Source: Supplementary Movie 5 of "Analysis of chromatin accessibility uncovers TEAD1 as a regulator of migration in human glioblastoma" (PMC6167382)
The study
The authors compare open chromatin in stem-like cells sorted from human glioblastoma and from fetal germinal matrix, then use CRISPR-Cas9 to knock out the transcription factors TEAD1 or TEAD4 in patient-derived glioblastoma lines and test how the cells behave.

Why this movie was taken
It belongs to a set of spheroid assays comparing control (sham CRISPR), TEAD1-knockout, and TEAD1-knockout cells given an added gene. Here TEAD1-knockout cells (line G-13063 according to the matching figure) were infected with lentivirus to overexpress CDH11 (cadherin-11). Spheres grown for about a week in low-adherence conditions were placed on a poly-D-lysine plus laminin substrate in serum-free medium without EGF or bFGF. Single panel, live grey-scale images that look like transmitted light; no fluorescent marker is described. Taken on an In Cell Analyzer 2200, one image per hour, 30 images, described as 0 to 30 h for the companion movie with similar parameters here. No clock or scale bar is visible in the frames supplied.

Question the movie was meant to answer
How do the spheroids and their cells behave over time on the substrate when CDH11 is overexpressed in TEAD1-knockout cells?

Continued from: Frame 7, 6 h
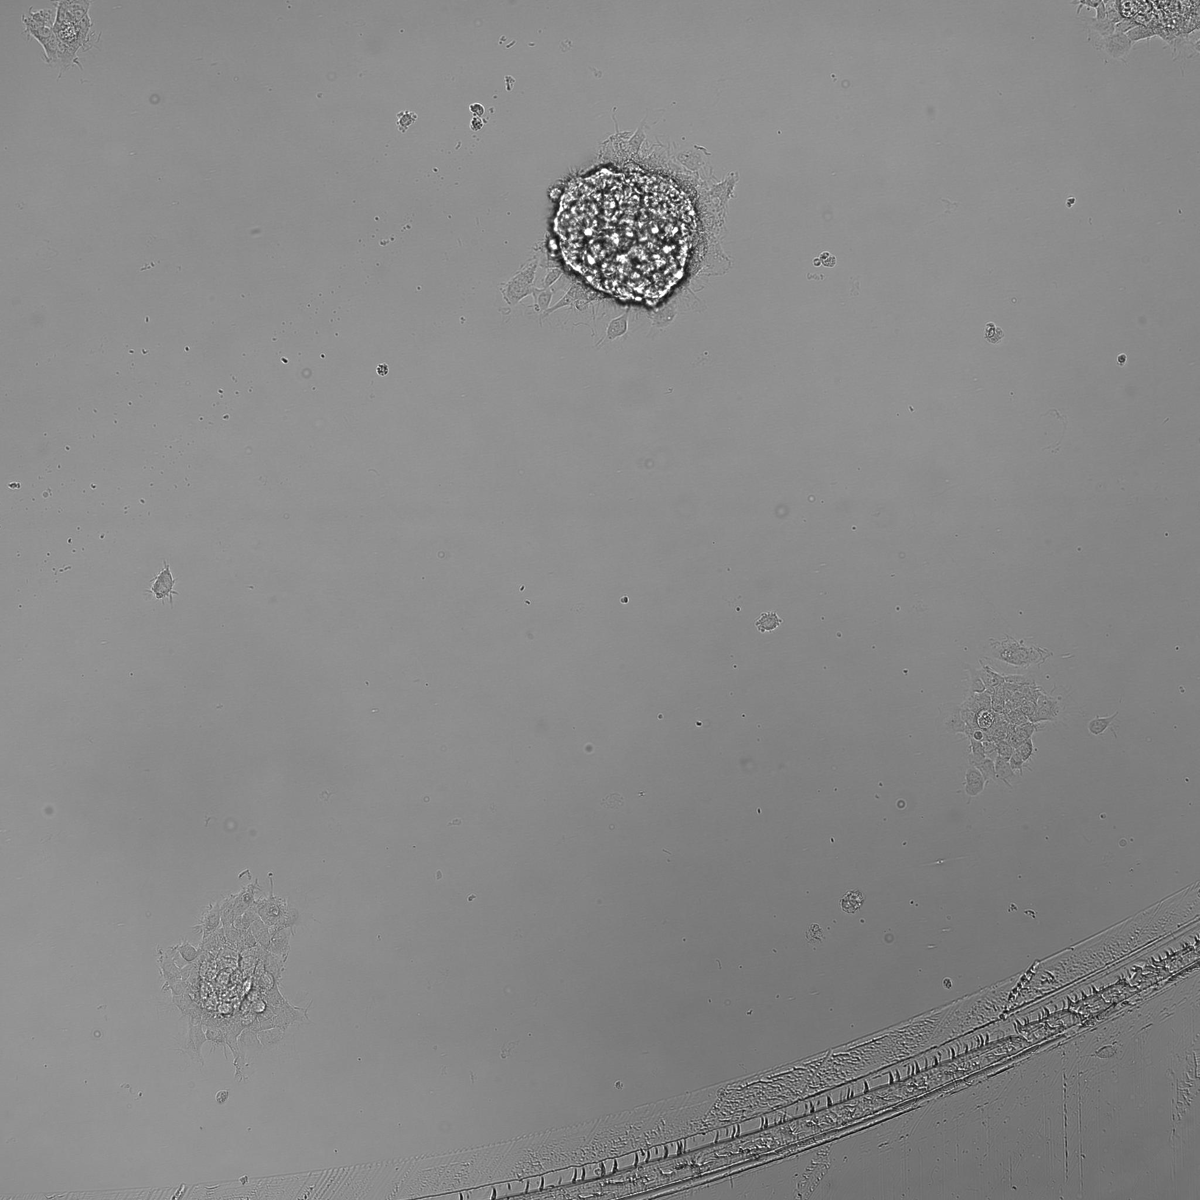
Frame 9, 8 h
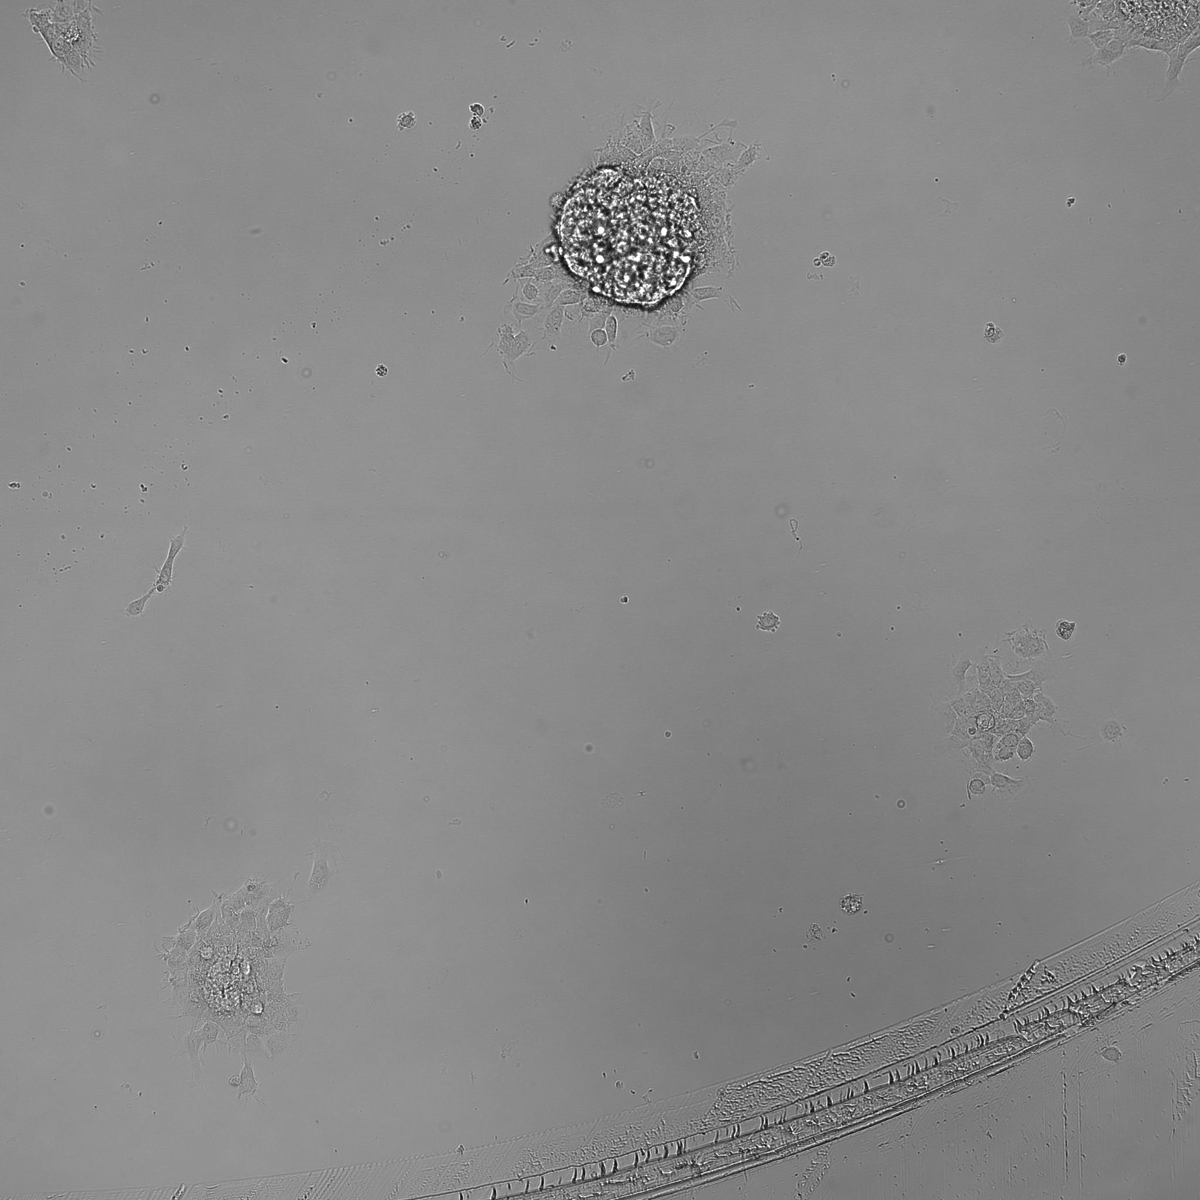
Cells are now leaving the larger groups individually, so release from neighbours has joined spreading as a main part of outgrowth. At the smaller spheroid, an edge cell had stretched outward by 7 h and sits beyond bare substrate by 8 h, while another pulls away on the opposite side. The large spheroid sends out a loose stream of separate cell bodies along one flank and a wider, spiky sheet on the other, yet its tall core persists as a reservoir.

Traction is still not steadily directed. In the small island, a cell that reached out on a narrow stalk at 7 h has pulled back and rounded by 8 h. The detached cell has advanced only slightly, apparently trailing a thin fibre back toward the group, probably membrane held by old adhesions.

A spindle cell beside the large spheroid rounded at 7 h, and a rounded and an elongated cell lie side by side there at 8 h. The round one has kept its size, which favours a neighbour moving in over a fresh division, though hourly images cannot settle it. An isolated spiky cell elongated strongly, then became two lobes joined by a thin bridge without being caught round in between. It may be one stretched cell, two daughters, or two cells stuck together since plating, since it already looked two-part at 0 h.

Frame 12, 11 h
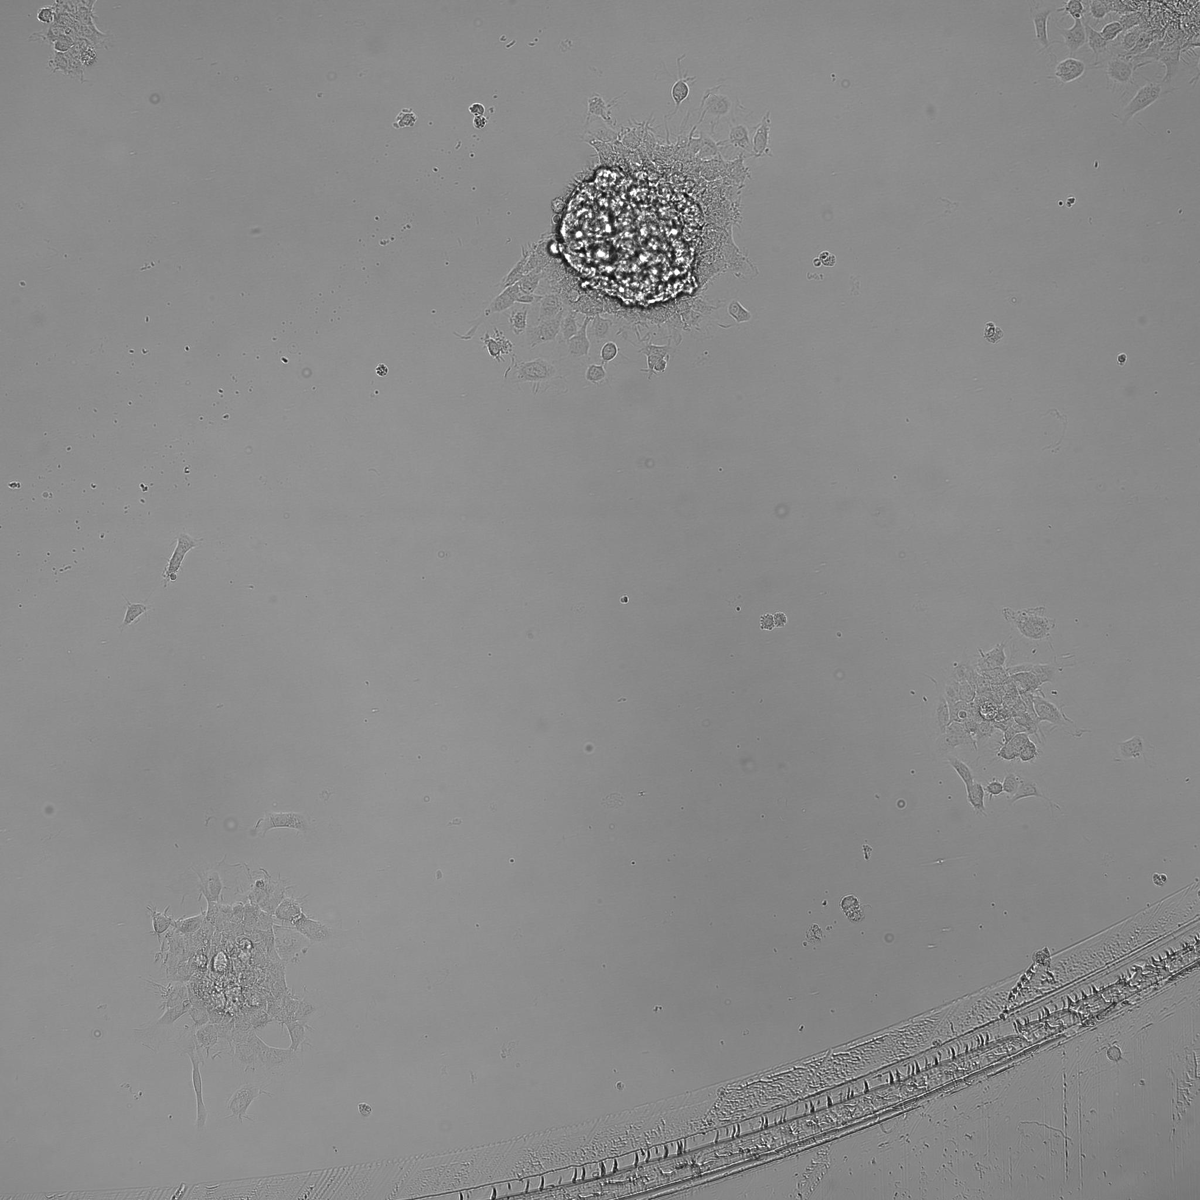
The cells are now both dispersing and dividing. The clearest division is an isolated spiky cell that became smooth and round by 10 h and was two smaller, spiky, touching cells by 11 h, the sequence expected of mitosis. It shows that at least some of these cells can complete a division hours after plating without EGF or bFGF, although this one may have been committed to divide before the factors were withdrawn, and one isolated cell cannot show how much division adds to outgrowth. The two lobes joined by a bridge at 8 h have separated into two bodies, favouring two cells over one stretched cell.

The large spheroid's cells now spread farther, with one beyond the skirt bearing long processes, yet its tall core has not shrunk. The smaller spheroid's core keeps lowering as its detached leading cell moves away and broadens, probably behind a lamella pushed by branched actin. Beside the small island, cells that pulled away remain in short chains and pairs, suggesting that contacts are remodelled rather than simply lost. CDH11 could support this, but the movie cannot assign it.

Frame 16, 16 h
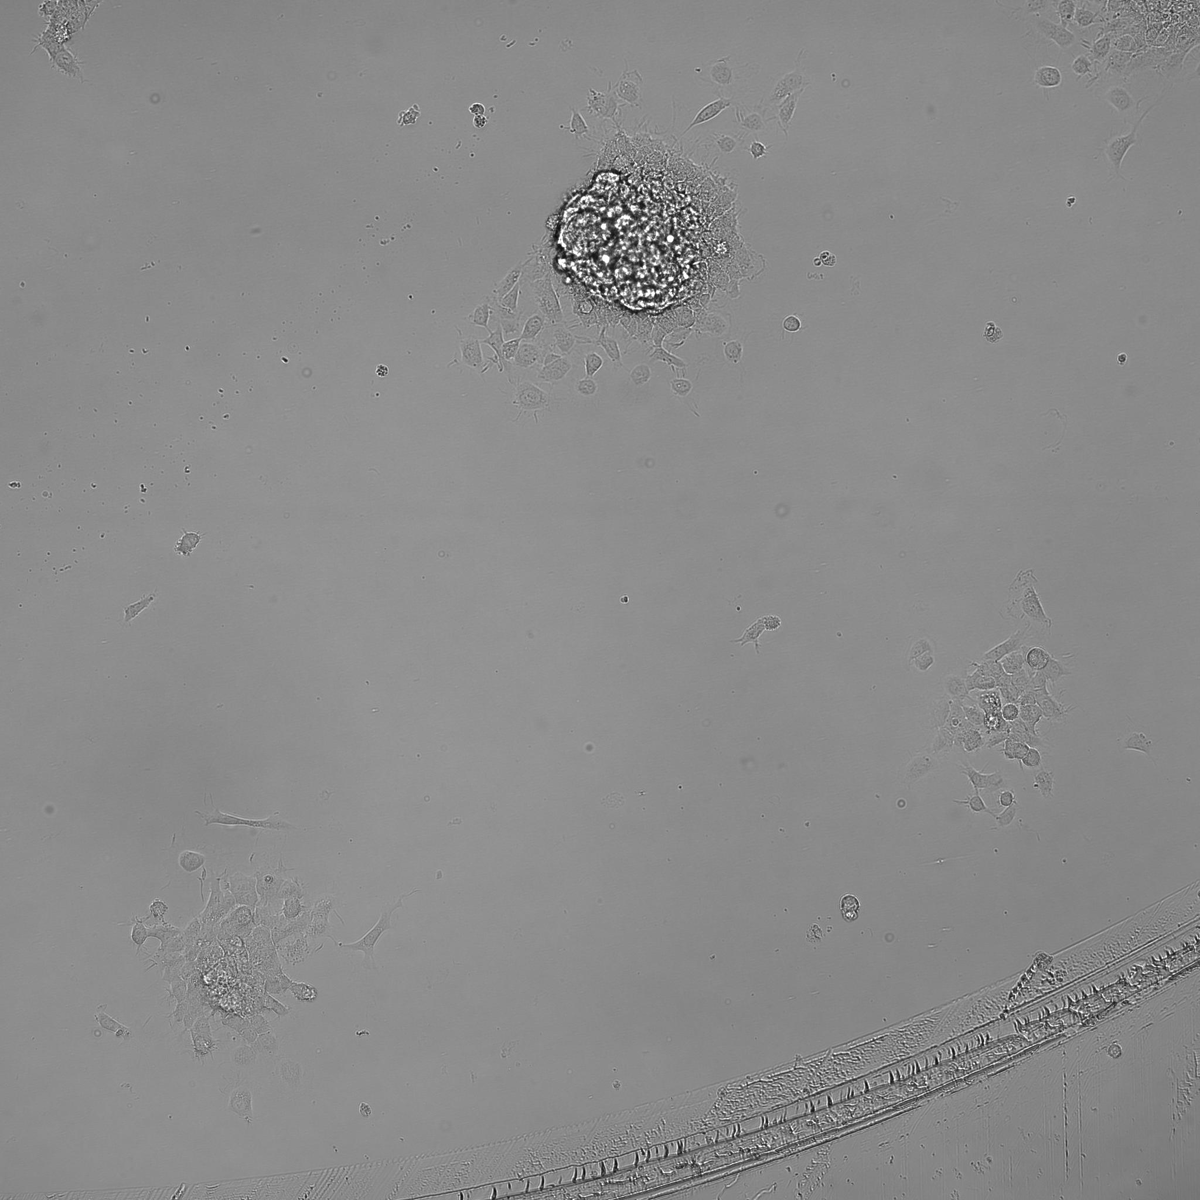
The cells are now increasingly moving as individuals, and the newborn pair shows that division does not end their ability to form protrusions. The two isolated daughters pressed together at 12–13 h. One then elongated by 14 h and carried a forked protrusion by 16 h while the other stayed round, so they rebuild adhesions at different rates, probably still in contact.

Around the large spheroid, cells beyond the skirt have separated into spindle, pointed and rounded forms with bare laminin between them, yet the tall core persists, so loss from its base has not emptied it. At the smaller spheroid, two edge cells have broken away, one with a long process. The earlier leading cell slid sideways by about two cell widths between 11 and 13 h, then stretched out nearly in place without going farther from the sheet, so it can travel quickly but without a fixed outward direction.

The small island sheds another cell by 16 h. Several smooth, round cells stand within it. One has stayed round since 14 h and another since 13–14 h, which is long for an ordinary mitosis, so loss of grip or sitting on top of neighbours is at least as likely as division. Contacting pairs persist, but CDH11's role remains unresolved.

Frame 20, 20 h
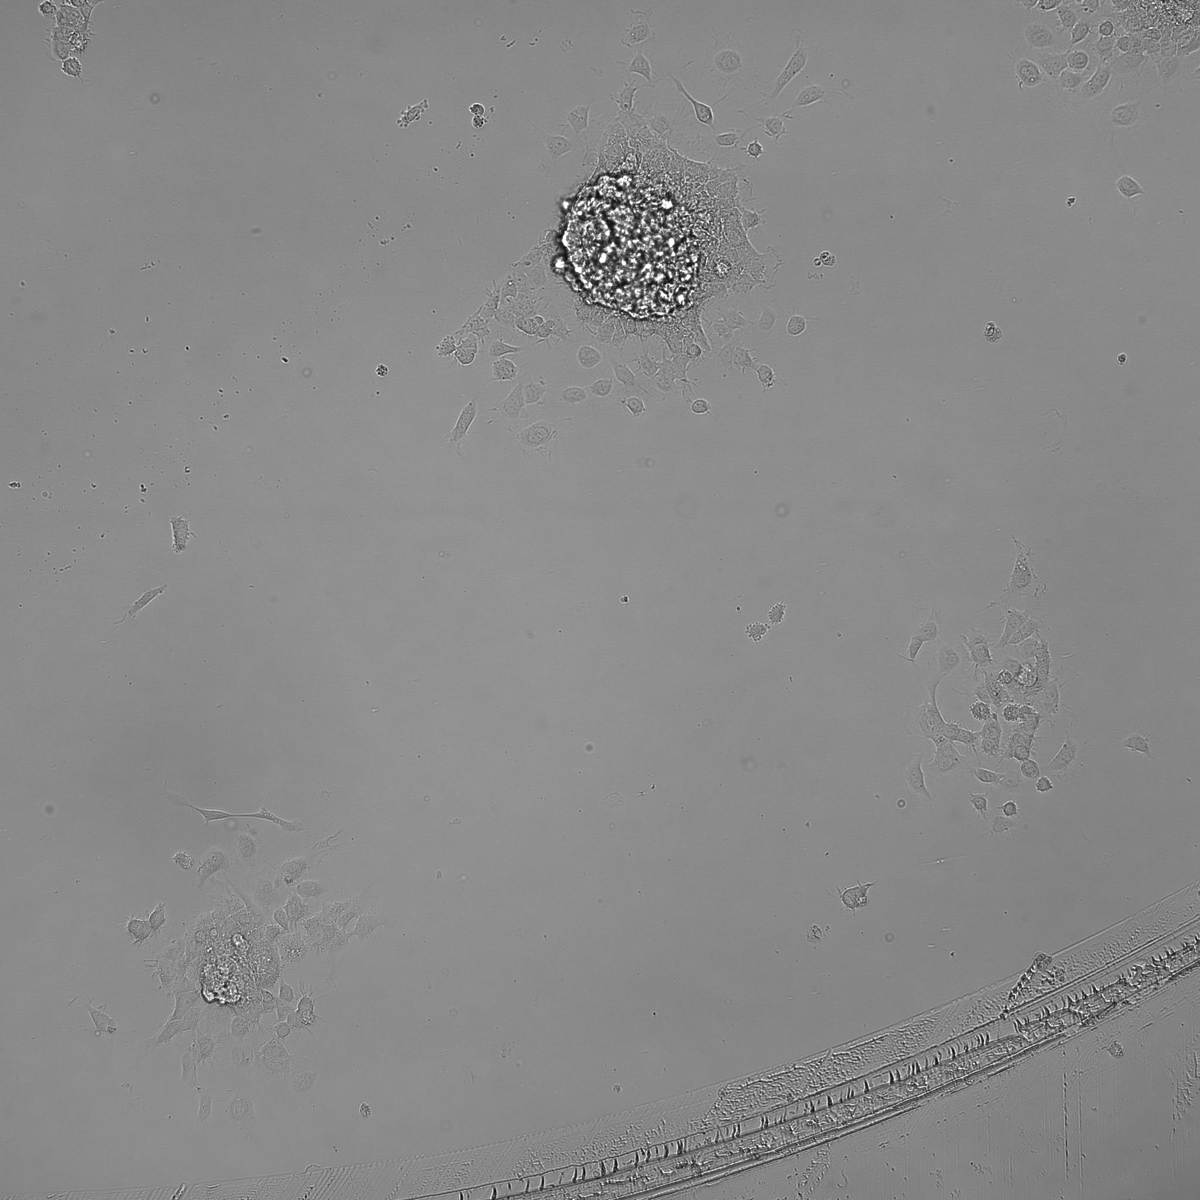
The cells are loosening their groups, but separation remains unsteady and sometimes brief. The two isolated daughters parted by 18 h. One stretched a long process away from its sister at 19 h, then both were compact and spiky by 20 h, close but apparently not touching. Losing that contact therefore did not commit them to travel; the protrusion probably failed to hold its adhesions against actomyosin contraction.

The small island has opened into curved chains around bare laminin, so its cells rearrange while keeping some contacts. Two compact, spiky cells now lie side by side there, but they do not look newly divided: one was already round at 16 h, and the flatter cell beside it shrank at 17 h and then pressed against it. A larger round cell stayed smooth through 19 h and only then changed outline, so rounding here often outlasts a usual mitosis.

Cells around the large spheroid have moved farther out, and its skirt has broadened with angular, concave edges, suggesting tension between anchored points. Its core is still tall. The smaller spheroid's leading cell has become two bodies joined by a thin bridge, either a stretched cell or two cells. One of its two breakaways rounded at 17 h and has since rejoined the sheet edge, so detachment is reversible; the other stays apart.

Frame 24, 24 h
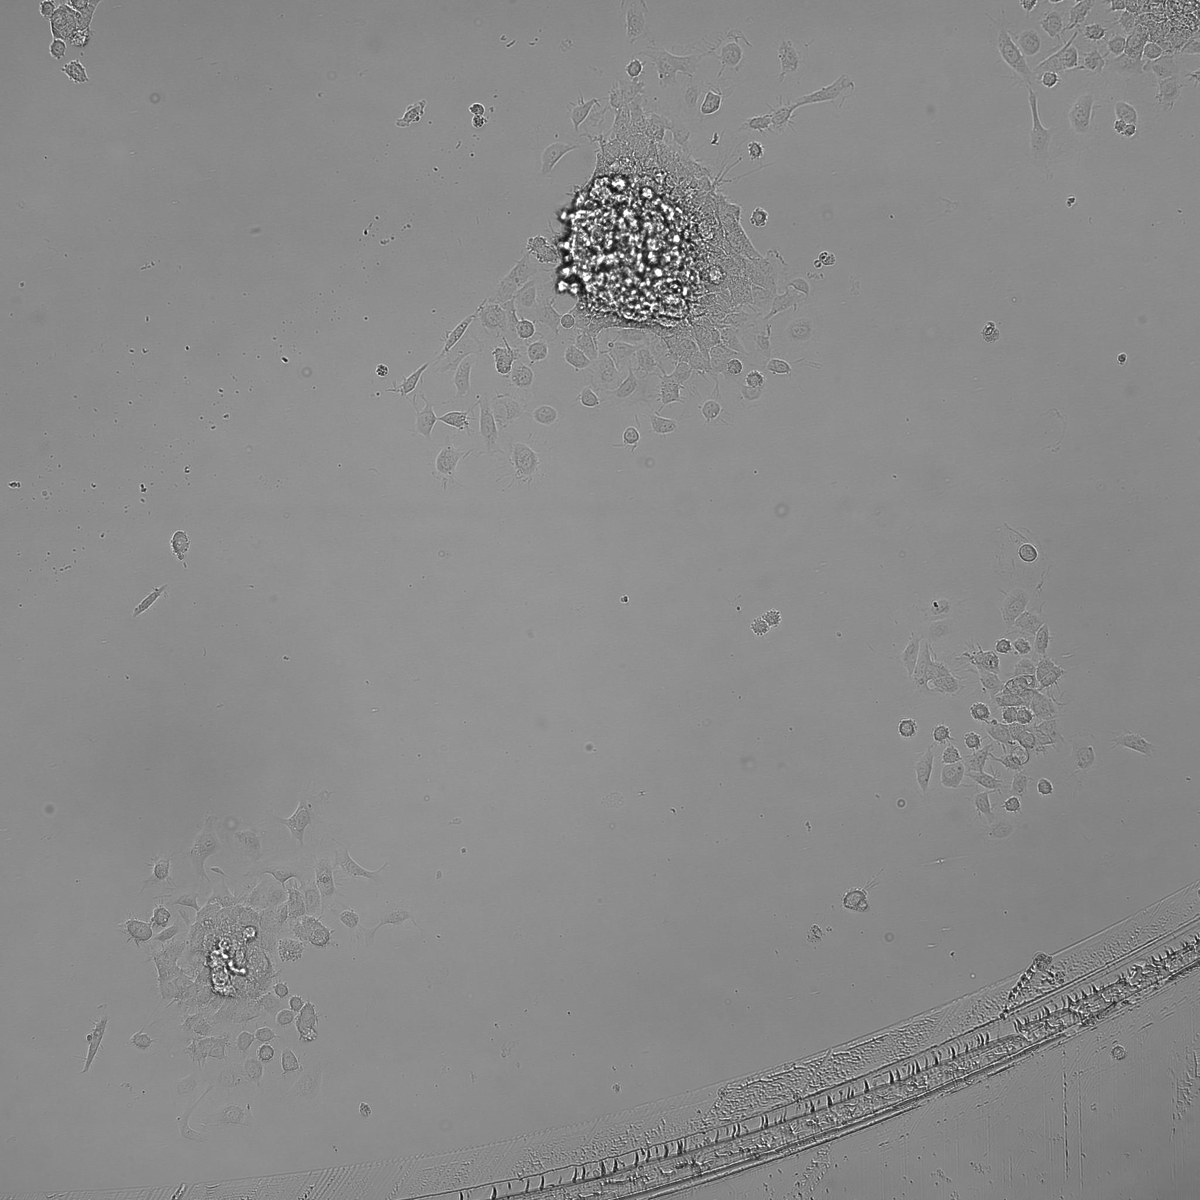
The cells are dispersing further by alternating grip and release, and the large spheroid's fan shows this best. A rounded clump at its outer edge loosened at 21–22 h into spindle and pointed cells, which by 24 h lie farther out in a loose line, some nearly end to end. Brief contacts probably steer cells without holding them. The tall core persists, but its rim facing the fan is more ragged, with rounded cells bulging out, perhaps because local cohesion is weakening.

The smaller spheroid's raised core is reduced to a small remnant within a flat sheet. Its bridged pair turns out to be one stretched cell: by 22 h the far lobe had thinned into a rod trailing from the near body, and by 24 h that tail had been drawn in, leaving a single compact cell.

The isolated daughters are touching again, still compact and spiky, so their separation was reversible. In the small island, compact, spiky cells have become much more common, roughly a dozen against about seven at 20 h, and many are single rather than paired. Cells are therefore losing spread area faster than division could explain, probably through weakened adhesion or contraction. The large round cell at 21 h is probably the same one seen rounded for hours before, and it has been pressed among its neighbours since, so it is poor evidence of division.

